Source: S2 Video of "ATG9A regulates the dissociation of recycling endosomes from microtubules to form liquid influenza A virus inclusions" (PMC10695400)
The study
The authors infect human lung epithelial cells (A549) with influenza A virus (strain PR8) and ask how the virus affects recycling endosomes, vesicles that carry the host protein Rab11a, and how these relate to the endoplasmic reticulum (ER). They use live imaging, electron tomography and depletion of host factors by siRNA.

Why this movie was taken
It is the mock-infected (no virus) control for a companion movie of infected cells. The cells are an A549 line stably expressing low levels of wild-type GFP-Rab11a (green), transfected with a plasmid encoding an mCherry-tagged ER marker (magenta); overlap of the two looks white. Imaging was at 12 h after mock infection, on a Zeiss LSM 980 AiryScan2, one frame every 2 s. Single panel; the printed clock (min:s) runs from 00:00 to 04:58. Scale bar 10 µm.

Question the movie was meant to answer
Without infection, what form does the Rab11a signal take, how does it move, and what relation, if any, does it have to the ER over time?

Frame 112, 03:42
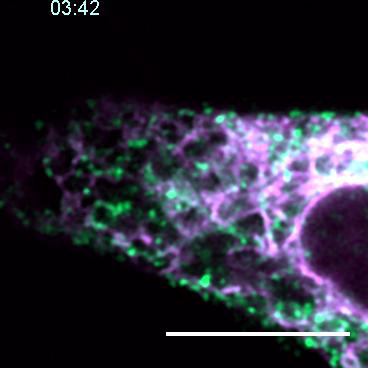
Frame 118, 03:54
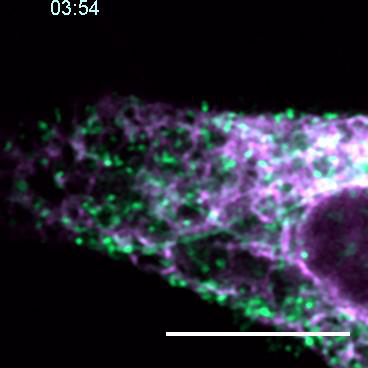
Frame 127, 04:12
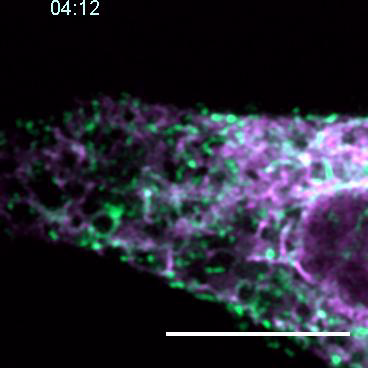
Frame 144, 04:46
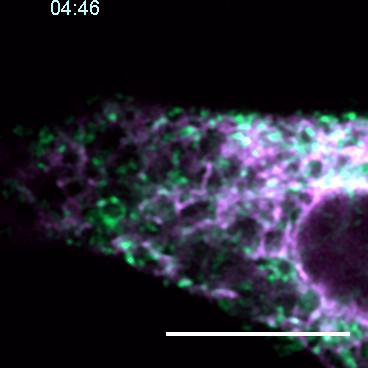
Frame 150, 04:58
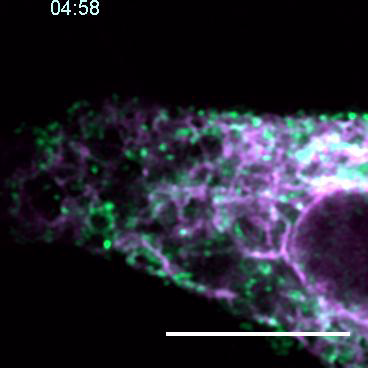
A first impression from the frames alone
A long-lived Rab11a ring around a dark, ER-poor centre outlasts almost all other Rab11a structures. Seen: from about 03:36 to 04:58 Rab11a repeatedly outlines a round dark centre about 1 to 1.5 µm across, with little ER marker on it, while nearby puncta change within seconds. Inference: it may be one enlarged endosome, or another rounded organelle (lysosome, macropinosome, lipid droplet) that carriers visit. The background describes Rab11a as vesicles and does not predict a micrometre-scale ring in an uninfected cell. Low-level GFP-Rab11a expression could still enlarge endosomes.

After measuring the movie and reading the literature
A micrometre-wide Rab11a ring lasting 40 seconds
In one uninfected lung cell (1 of 1 filmed this way), the recycling-vesicle protein Rab11a outlines one hollow round body about 1.1 to 1.3 micrometres wide for 40 seconds without a break; what the body is was not tested, and the simplest reading is an ordinary large endosome.

What fails comes first. The first reader's ring does not run unbroken to the end of the movie: it disappears at frames 131-132, returns in pieces, and jumps 1.4 um between 149 and 150. It does not begin at 03:36: similar rings appear in the same zone near frames 45-52, 84-93 and 101-106. Whether it outlasts other Rab11a structures was tested only among ring-shaped sites, where it ranks third by span; the longer ones lie against the scale bar or have gaps.

What remains is one ring episode in one cell. From frame 110 to 130 (03:38 to 04:18) a closed Rab11a outline surrounds a centre dark in both Rab11a and ER marker, in 21 of 21 frames. The profile rises from 6 at the centre to 78 at the wall, giving 1.1-1.3 um across; the ER marker is missing inside and at background outside. With frame order shuffled, the same tracker finds no ring spanning more than 9 frames. Against 235 other ER voids, the target's Rab11a contrast is at or about the 97th percentile or higher in 4 of 5 sampled frames, but its absolute wall intensity is less exceptional and one frame falls below the 90th percentile.

Recycling endosomes are usually pictured as small vesicles and thin tubules. The likeliest object here is an ordinary large endosome or macropinosome whose wall, or attached tubules, carries Rab11a; bright patches and a stalk on the wall fit this. That is inference. No marker, z-stack or endogenous stain exists, so carriers gathered round a lysosome, lipid droplet or lamellar body, or a chance loop, remain possible.

The paper calls mock Rab11a a tubulovesicular network and its Fig 1D shows only 00:06-00:20, elsewhere in the cell. Fig 2C and S2B label small vesicles; S1B shows puncta; response s028 says nothing of rings in the passages read. Responses s029 and s030 were not opened and the mock tomogram movies were not viewed.

The nearest opened paper counts Rab11 compartments over 1 um in fly secretory cells; another shows micrometre macropinosomes with patchy recycling membrane in human cells. What is left as new is small: one live 40 s example in a mock A549 cell. No confirmed repeat was found in 3 other Rab11a movies; one candidate in a mock, ATG9A-depleted cell was not checked by eye, and those data are coarser. The result is real but modest.

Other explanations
(1) Rab11a carriers and tubules gathered round another organelle (lysosome, lipid droplet, lamellar body); about 22%. For: bright mobile patches, patchy wall; ER-channel voids without any marker are common and persist up to 48 frames. Against: the wall is often a smooth line (frames 115-117). Not excludable without markers. (2) Chance loop of carriers in an ER void; about 13% for frames 110-130, more likely for the one- to few-frame rings elsewhere. For: a loose ring template is not specific, best path 1.35, another site 1.34, shuffled 1.25-1.27. Against: the stricter tracker finds nothing beyond 9 frames in shuffled copies. (3) AiryScan, display or channel-subtraction artefact; about 5%. Against: visible in raw colour frames, little saturation, moves and deforms. Endosomes enlarged by GFP-Rab11a expression or transfection are compatible with the main reading and untested.

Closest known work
Nearest opened: PMC7429491 (keyword passages): counts large (over 1 um) non-acidic Rab11-marked compartments in fly secondary cells and reports Rab11a-carrying exosomes from human cancer lines. Same: micrometre Rab11 compartment. Differs: specialised fly gland cell. PMC8325962 (opened, keyword passages): macropinosomes over 1 um in RPE-1 cells with patches of recycling-tubule factors on the membrane. Same: size, ring, patchy tubulating wall. Differs: Phafin2/JIP4; no Rab11 result in the passages returned. PMC9359993 (abstract opening only, not opened): vesicles kiss-and-run at sorting endosomes. PMC10695400 (source, opened in passages): same movie, ring not described. Left as new: only that one such ring is seen live, for 40 s, in a mock A549 cell with low GFP-Rab11a.

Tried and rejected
Loose ring template with best-path linking: not specific, another site scored almost as high. Unrestricted greedy tracker: wandered off the ring after frame 134 and before 108, not used there. Continuous track from frame 84 to 150: rejected, gaps and jumps. Seeds at frames 63 and 145 failed the tracker, seeds 101 and 149 passed for one frame only. Drift, spliced frames and saturation as cause: rejected. ER-void explanation alone: voids are long-lived (up to 48 frames), but the median one has no Rab11a wall contrast (-0.03).

